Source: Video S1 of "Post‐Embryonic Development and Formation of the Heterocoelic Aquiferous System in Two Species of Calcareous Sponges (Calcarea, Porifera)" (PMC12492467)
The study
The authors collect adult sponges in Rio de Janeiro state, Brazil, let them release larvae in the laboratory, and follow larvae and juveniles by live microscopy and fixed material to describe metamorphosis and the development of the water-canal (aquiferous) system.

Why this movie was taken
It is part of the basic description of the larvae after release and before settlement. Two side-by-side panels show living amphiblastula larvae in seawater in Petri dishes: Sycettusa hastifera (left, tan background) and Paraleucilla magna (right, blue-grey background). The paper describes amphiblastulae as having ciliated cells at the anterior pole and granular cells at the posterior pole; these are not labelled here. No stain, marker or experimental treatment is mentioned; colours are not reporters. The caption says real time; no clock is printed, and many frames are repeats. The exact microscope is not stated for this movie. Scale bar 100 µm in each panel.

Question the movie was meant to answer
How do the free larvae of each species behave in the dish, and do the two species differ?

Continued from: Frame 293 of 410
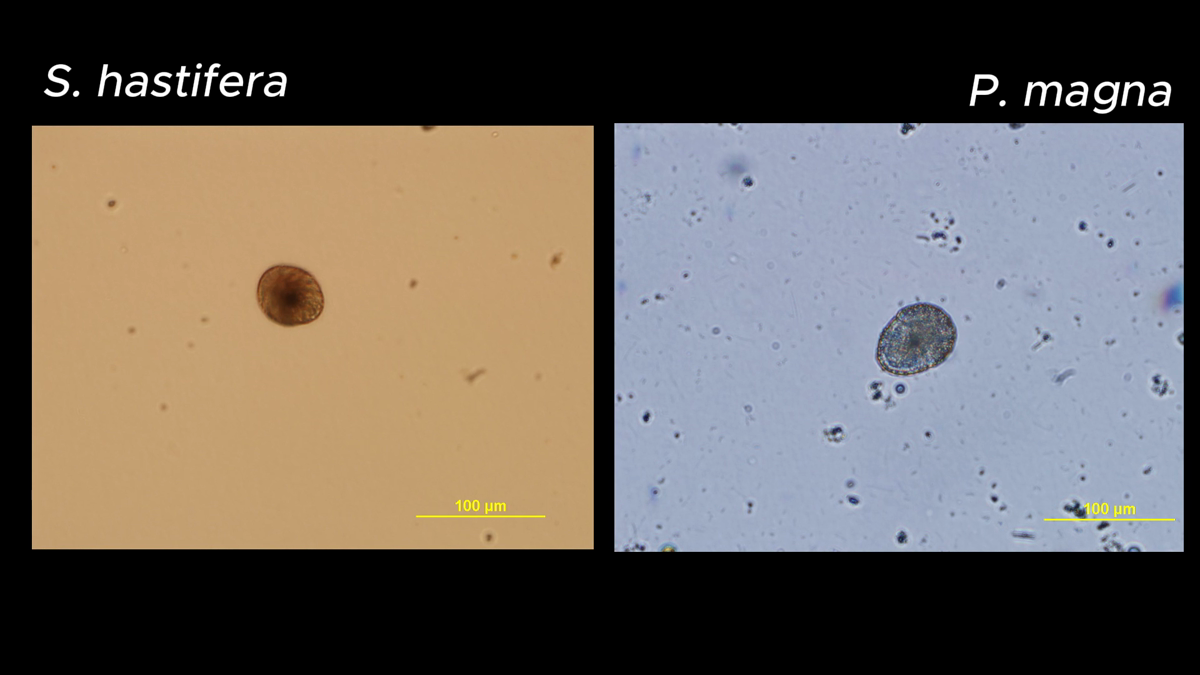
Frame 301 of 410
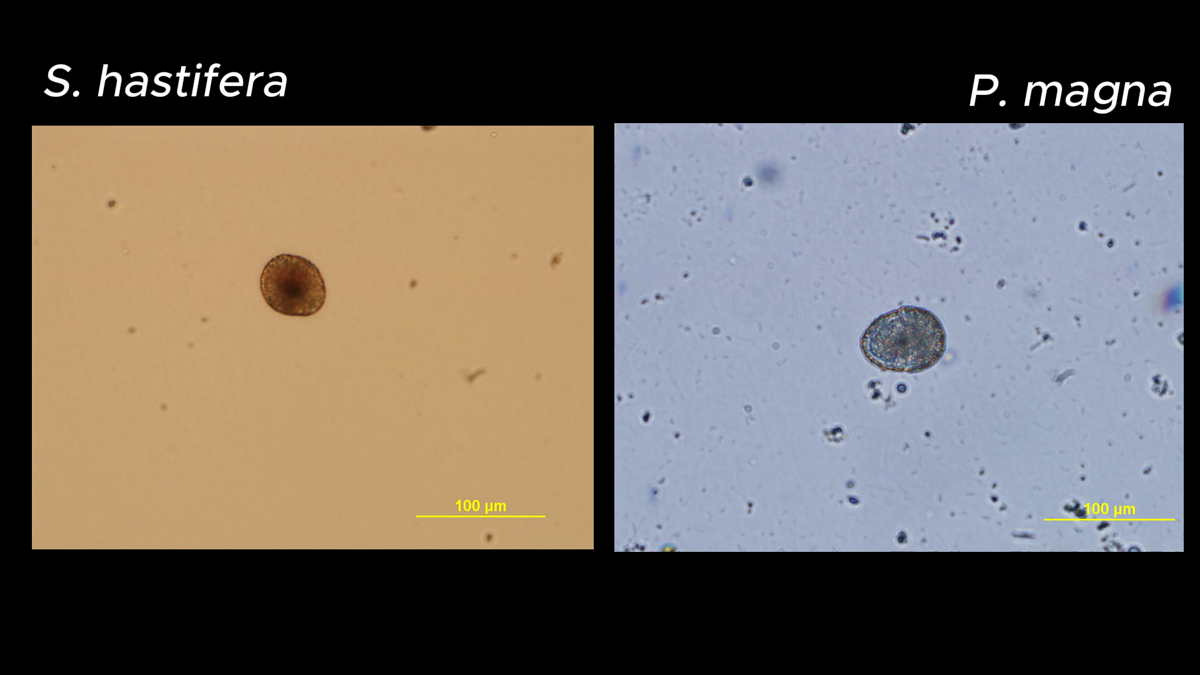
The *S. hastifera* larva is moving again after its stall: it travels 7–8 µm in a few steps, about as far as its best earlier gains but over a shorter interval. The radial streaks that had been clear on one side fade, and a more even, granular margin appears. The body has therefore probably rolled or tilted, presenting different cells to view, although a change in focal depth could contribute. Movement paired with a changed aspect favours intermittent net thrust from a rotating, flagellated larva over attachment. A distant suspended particle drifts at about a right angle to this course, so a current shared by both is unlikely, but with no leading end identifiable a brief local flow remains possible.

The *P. magna* larva holds its turning course, travelling about 9 µm as its axis swings roughly 25° in the same sense, so its speed and turning rate are a little below those before. The narrower end still leads, and a small particle uncovered behind the body stays in place, showing again that the larva slides past without sticking.

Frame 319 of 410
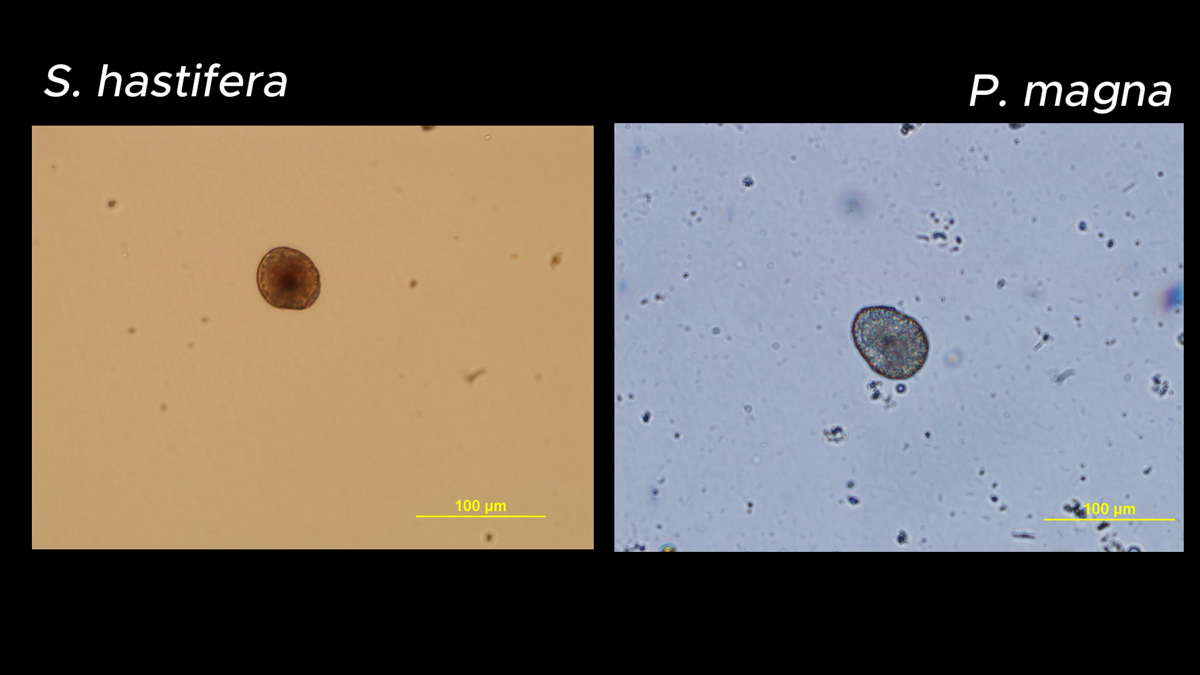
The *P. magna* larva has gone from swimming in a curve to almost pivoting on the spot. It travels about 10 µm while its axis swings roughly 55° in the established sense, but nearly all of that travel comes early; the later turn of about 30° leaves its centre almost fixed. Net forward progress and turning can therefore vary separately, which weakens the earlier impression of stable thrust. Flagellar force may now act mostly as torque, or the body may be pitching or dragging against the dish. Its leading end looks blunter and its rim darker, which would suit a tilt, and its flank lies beside settled particles, though contact is not evident. The turn continues and the body stays compact, so this is not settlement.

The blurred particle drifts a further 70 µm or so the opposite way, so a shared current still does not explain the larva's motion.

The *S. hastifera* larva gains another 6–7 µm as its margin changes outline, consistent with weak swimming combined with rolling. For once, its travel approaches that of *P. magna*.

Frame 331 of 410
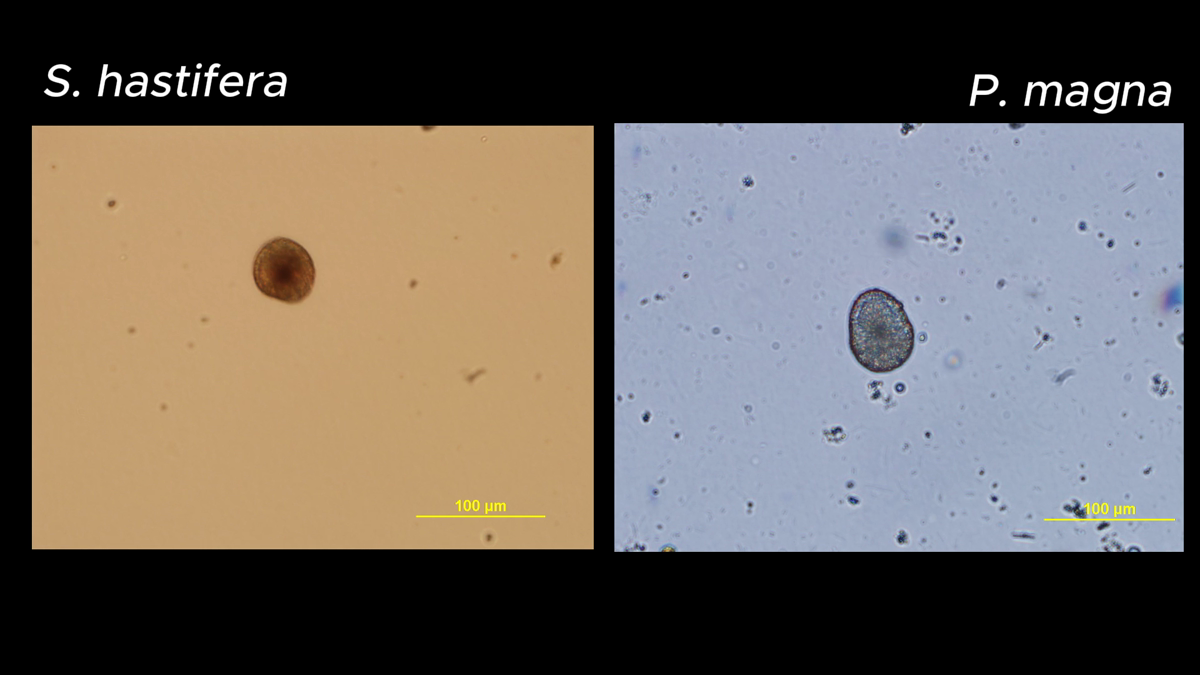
The *P. magna* larva regains forward progress after its near-pivot, so that stall was brief rather than the start of attachment. It travels about 12 µm while its axis swings roughly 40° in the established sense, and its course again lies between its starting and final headings, as expected from flagellar thrust fixed to the body. It also draws away from the settled particles behind it, leaving them in place, which argues against its flank having been stuck there. Its outline is more clearly oval again, so the blunter shape probably reflected a pitch or roll that has since eased. Tilt could also have shortened its apparent travel, making a drop in thrust unnecessary. The blurred particle still drifts about 40 µm in a different, largely opposing direction.

The *S. hastifera* larva advances another 7 µm or so in small steps while its flattened margin rounds out, consistent with continued weak swimming and rolling. *P. magna* covers more ground again, though less than twice as much.

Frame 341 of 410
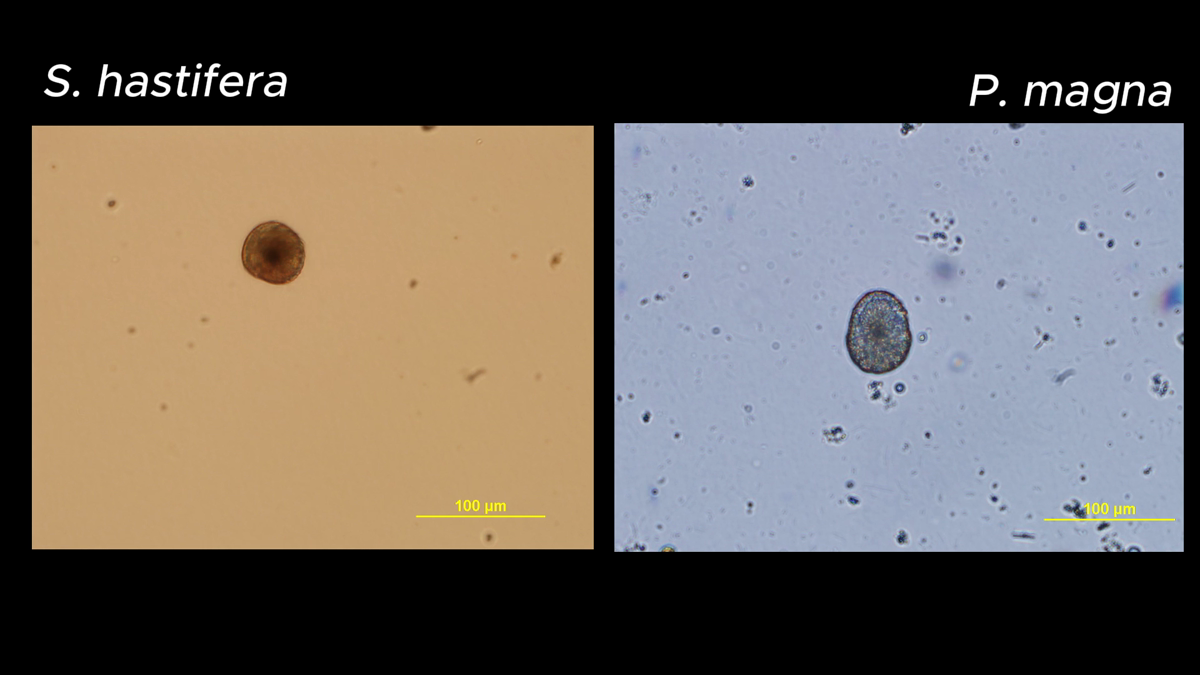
The *S. hastifera* larva makes its largest advance so far, about 16 µm. Most of this comes in one burst of roughly 12 µm, followed by a smaller step in a similar direction, while debris on the dish stays put and sharp. Its own margin blurs as it travels and then sharpens into a rounder, granular rim with one flattened side, so the body has probably rolled or briefly changed depth. A burst with a new aspect suits a pulse of net flagellar thrust. However, a suspended particle more than 100 µm away quickens at the same moment, though in a different direction, so the water itself was disturbed and a passing flow may have contributed.

The *P. magna* larva almost stalls: its centre shifts only 2–3 µm while its axis turns perhaps 15° and coarse granules become clearer along the rim. A pitch or roll would explain this as well as weaker thrust, and neither shows attachment. *S. hastifera* now covers more ground, so the earlier impression that *P. magna* is consistently the faster swimmer needs qualifying.

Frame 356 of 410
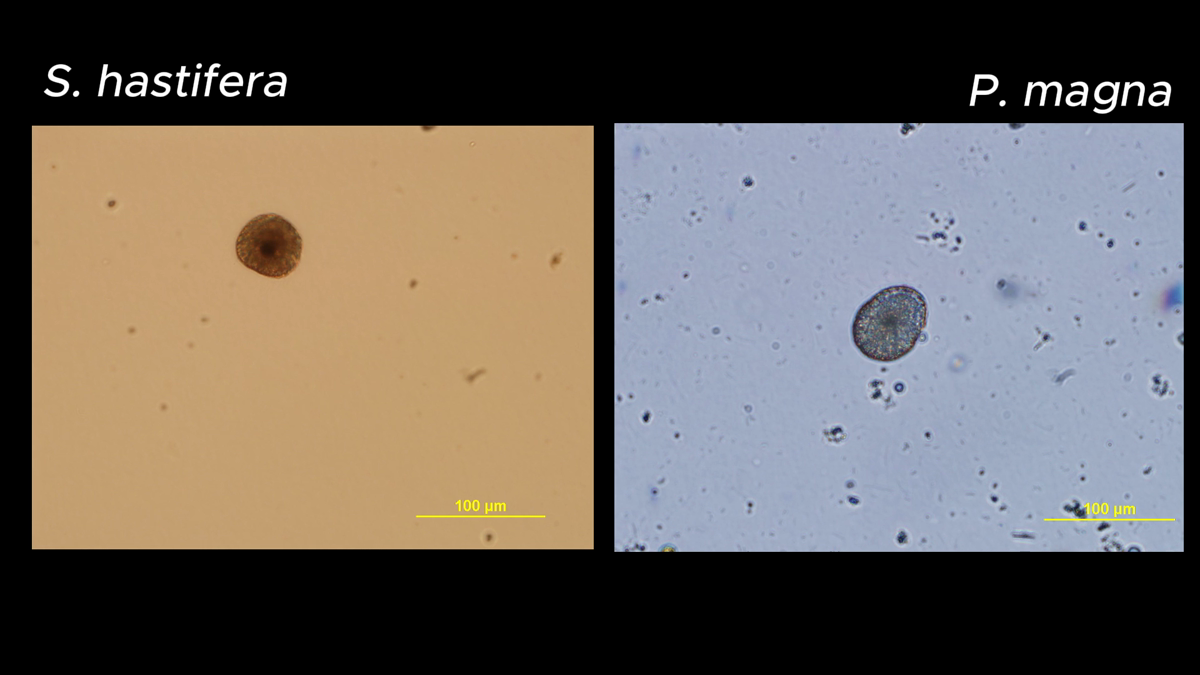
The *P. magna* larva recovers from its near-stall without any sign of having attached: it travels about 11 µm while its axis swings roughly 40° in the established sense, narrower end leading. A small particle emerges from beneath its trailing end and stays where it was, so the larva has again slid free. Its flank reaches another settled particle without dragging it or stopping. Repeated recovery suggests its flagellar drive persists, and that brief slowdowns reflect tilt, drag or temporary changes in thrust. The blurred particle drifts about 50 µm, now in a direction closer to the larva's course, but the suspended particle beside the larva scarcely moves, so water near the body is almost still and the advance must be the larva's own.

The *S. hastifera* larva gains about 7 µm, mostly early, as its granular margin sharpens and its flattened side becomes clearer. Its burst has therefore subsided into the same intermittent, probably rolling movement, with no sign of settlement.

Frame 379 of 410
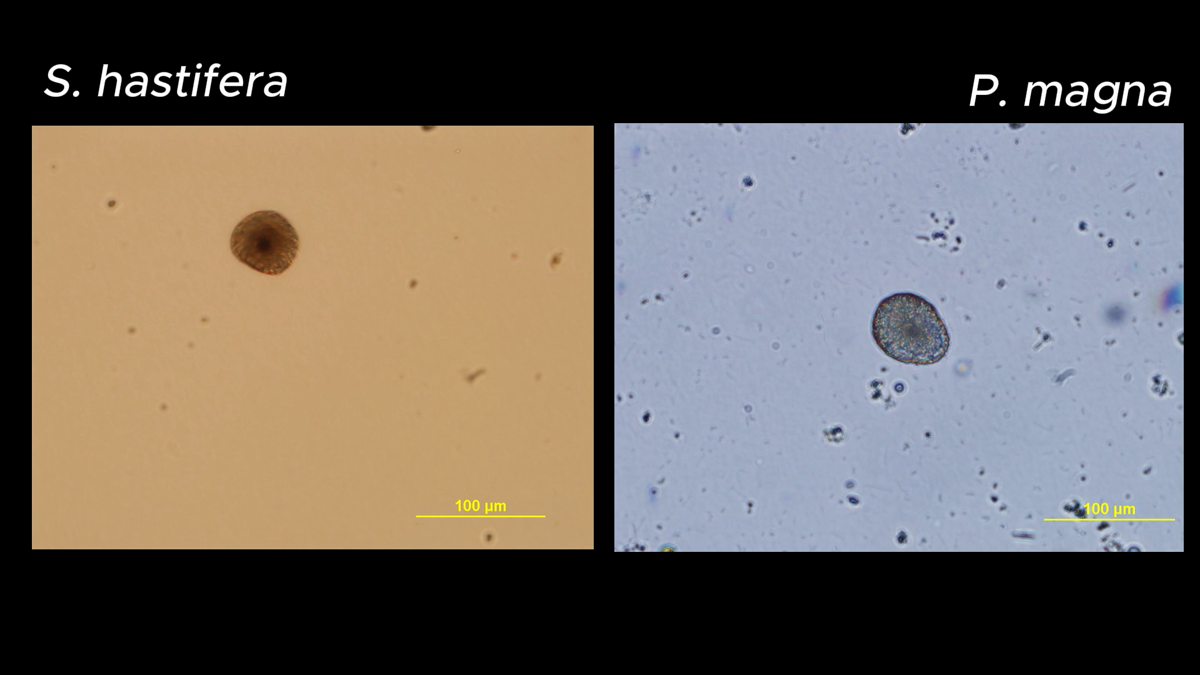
The *P. magna* larva makes another sharp turn in its established sense: its axis swings through roughly 90° while its centre moves only about 17 µm. It advances early, turns almost on the spot through the middle, then steps forward again along its new heading. Forward thrust and turning torque thus vary separately again, whether through changing flagellar force or through tilt and drag near the dish. The body now overlies the settled particle its flank had reached, without being held there.

The suspended particle drifts about 85 µm in nearly the larva's own direction, yet the larva travels no faster per frame than when the two were opposed. A shared current therefore probably adds little at the larva's depth, though frame repeats limit this comparison.

The *S. hastifera* larva gains only 3–4 µm, but radial streaks reappear along one side. Slow rolling with little net thrust again fits best.

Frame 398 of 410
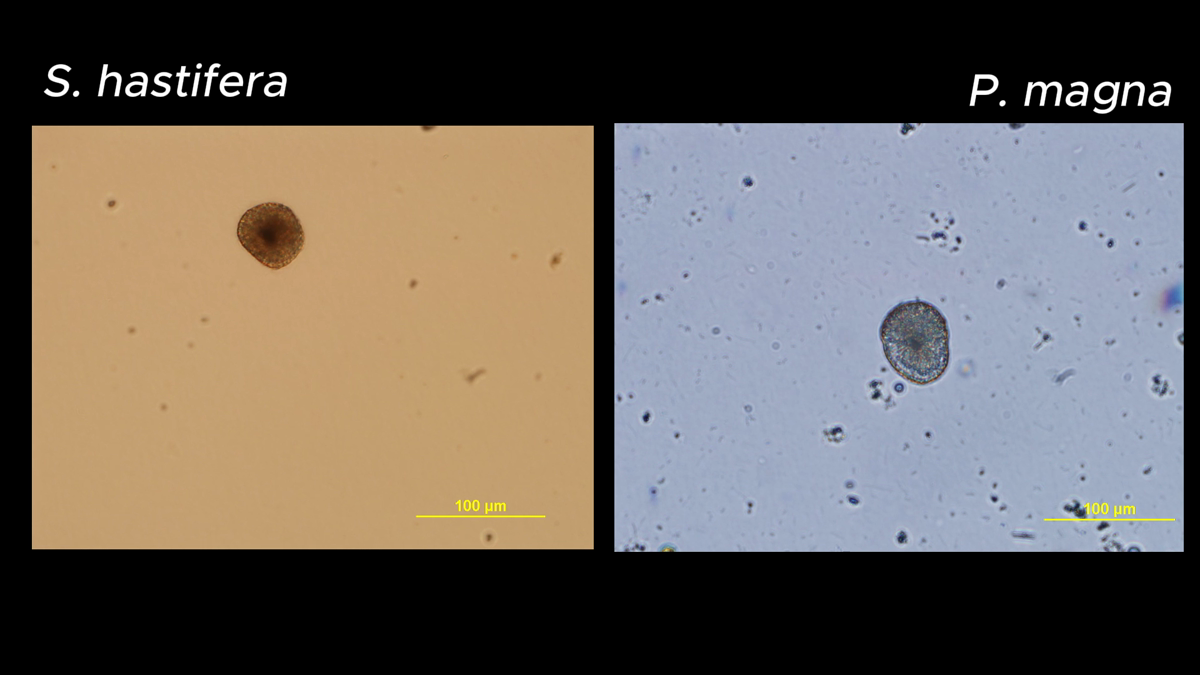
The *P. magna* larva keeps swimming along its curve, advancing about 10 µm as its axis swings roughly 40° in the established sense, with its pale-banded, narrower end leading. The shallow indentation on its flank shows clearly again, between the smooth-rimmed leading half, whose texture fans out from the dark centre, and the rougher, darker-rimmed trailing half. It probably marks the junction between the two cell populations; cross cells, four translucent cells at the equator of many amphiblastulae [PMC13336810], would also lie there, but none can be identified. Read this way, ciliated cells lead and granular cells follow, the usual arrangement, although unresolved cilia keep it short of proof. The blurred particle leaves at about 50° to the larva's course, and the suspended particle beside the larva drifts only a few micrometres, again favouring self-propulsion.

The *S. hastifera* larva gains about 8 µm in small steps, mostly early, as its radial streaks give way to a granular rim and its outline narrows at one end. Weak thrust with rolling still fits, and neither larva shows settlement.

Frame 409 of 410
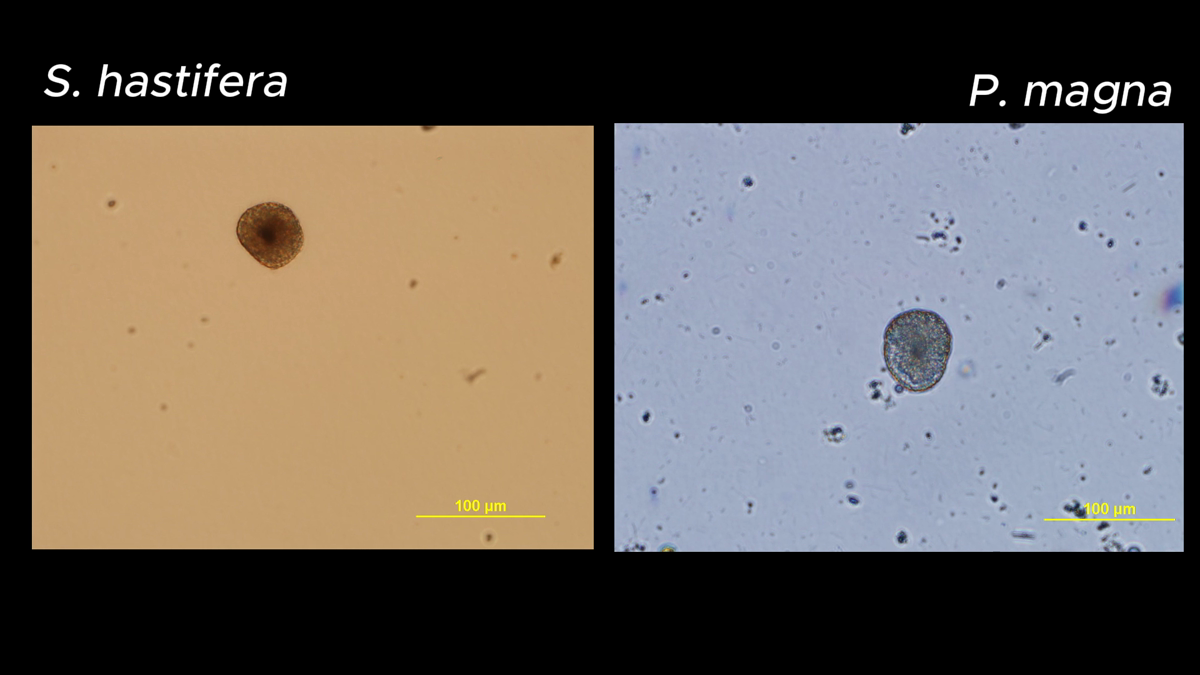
The *P. magna* larva is still swimming as the movie ends, but more slowly: it advances only about 6-7 µm while its axis turns roughly 20°, in the established sense. The pale-banded, probably ciliated end still leads and now reaches a small settled particle, which stays in place; this could be simple overlap, and there is no sign of adhesion. In *P. magna* the granular cells are the ones that spread on the substrate after settlement, so a larva travelling ciliated end first is not yet presenting its attaching cells. The flank indentation fades as the body turns, leaving a smoother outline, as expected if a slight roll or pitch carries the cell junction out of profile.

The *S. hastifera* larva moves no more than about 1 µm and keeps its aspect, another pause in its intermittent movement. Overall, *P. magna* circles persistently while *S. hastifera* moves in small, irregular advances with probable rolling. Both remain compact and unsettled, but with one larva each, this contrast could reflect age, condition or individual variation rather than species.

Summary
Calcareous sponge amphiblastulae disperse without nerves or muscle. In larvae of this type, ciliated cells at the anterior pole drive the body while granular posterior cells are non-motile [PMC13336810]; cilia are not resolved here, so thrust is inferred from motion. Times are frame numbers, since no clock is printed.

The *P. magna* larva circles throughout frames 152–409. Its axis turns about two and a third times in one sense along a path of roughly 260 µm, yet it ends only about 45–50 µm from its start. Its course follows its heading, while a suspended particle close beside it drifts only about 30 µm in the whole movie, so self-propulsion is clear. Its turning rate stays nearly constant to frame 293. It nearly pivots by 319, almost stalls by 341, then recovers, passing over settled particles without sticking.

The *S. hastifera* larva barely moves until about frame 241, then advances in small steps, with a burst of about 12 µm between 331 and 341. Its changing outline and reappearing streaks (293, 379) suggest rolling. It ends about 70 µm from its start. Both larvae remain compact and unsettled.

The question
The movie answers this partly. Both larvae stay free and unattached, but they move differently. *P. magna* circles persistently, with turning and heading-matched travel at frames 165–293 and 379. *S. hastifera* moves intermittently, probably rolling, as frames 252, 293, 301 and 341 show. *P. magna* usually covers more path, but *S. hastifera* has the larger net displacement because its course is straighter, so "faster" does not mean "disperses farther".

Self-propulsion is well supported for *P. magna*. It is likely but less secure for *S. hastifera*: a suspended particle over 100 µm away drifts in quite different directions, yet it quickens during the larva's one large burst. With one larva each, unknown ages and repeated frames, a species difference is not established.

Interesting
1. The narrower half of *P. magna*, with a pale band beneath a thin rim, leads throughout; the half with a darker, rougher margin follows, and a notch on the flanks separates them (165, 278–301, 398). This fits ciliated cells in front and granular cells behind. Confidence is moderate, because cilia are unseen and bright grains occur in both halves. High-speed imaging of flagella, then fixing the same larva, would test this.

2. *P. magna* keeps one turning sense, although progress and turning vary separately (319, 379), and around 263–274 its granules keep their places in the body, so it circles with little spin. This could mean asymmetric flagellar force or drag at the dish. I am confident of the turning, not its cause. Tracking many larvae in deep water and near surfaces, with beads mapping flow, would separate these.

3. *S. hastifera* advances in pauses and bursts along a fairly straight course (252–409). This could be pulsed beating, poorly directed thrust during rolling, or, for the burst before 341, a passing flow that also moved a distant particle. Confidence in a beating cause is low. Tracking live and immobilised larvae alongside neutrally buoyant beads, with continuous frame timing, would show whether pauses match changes in beat.

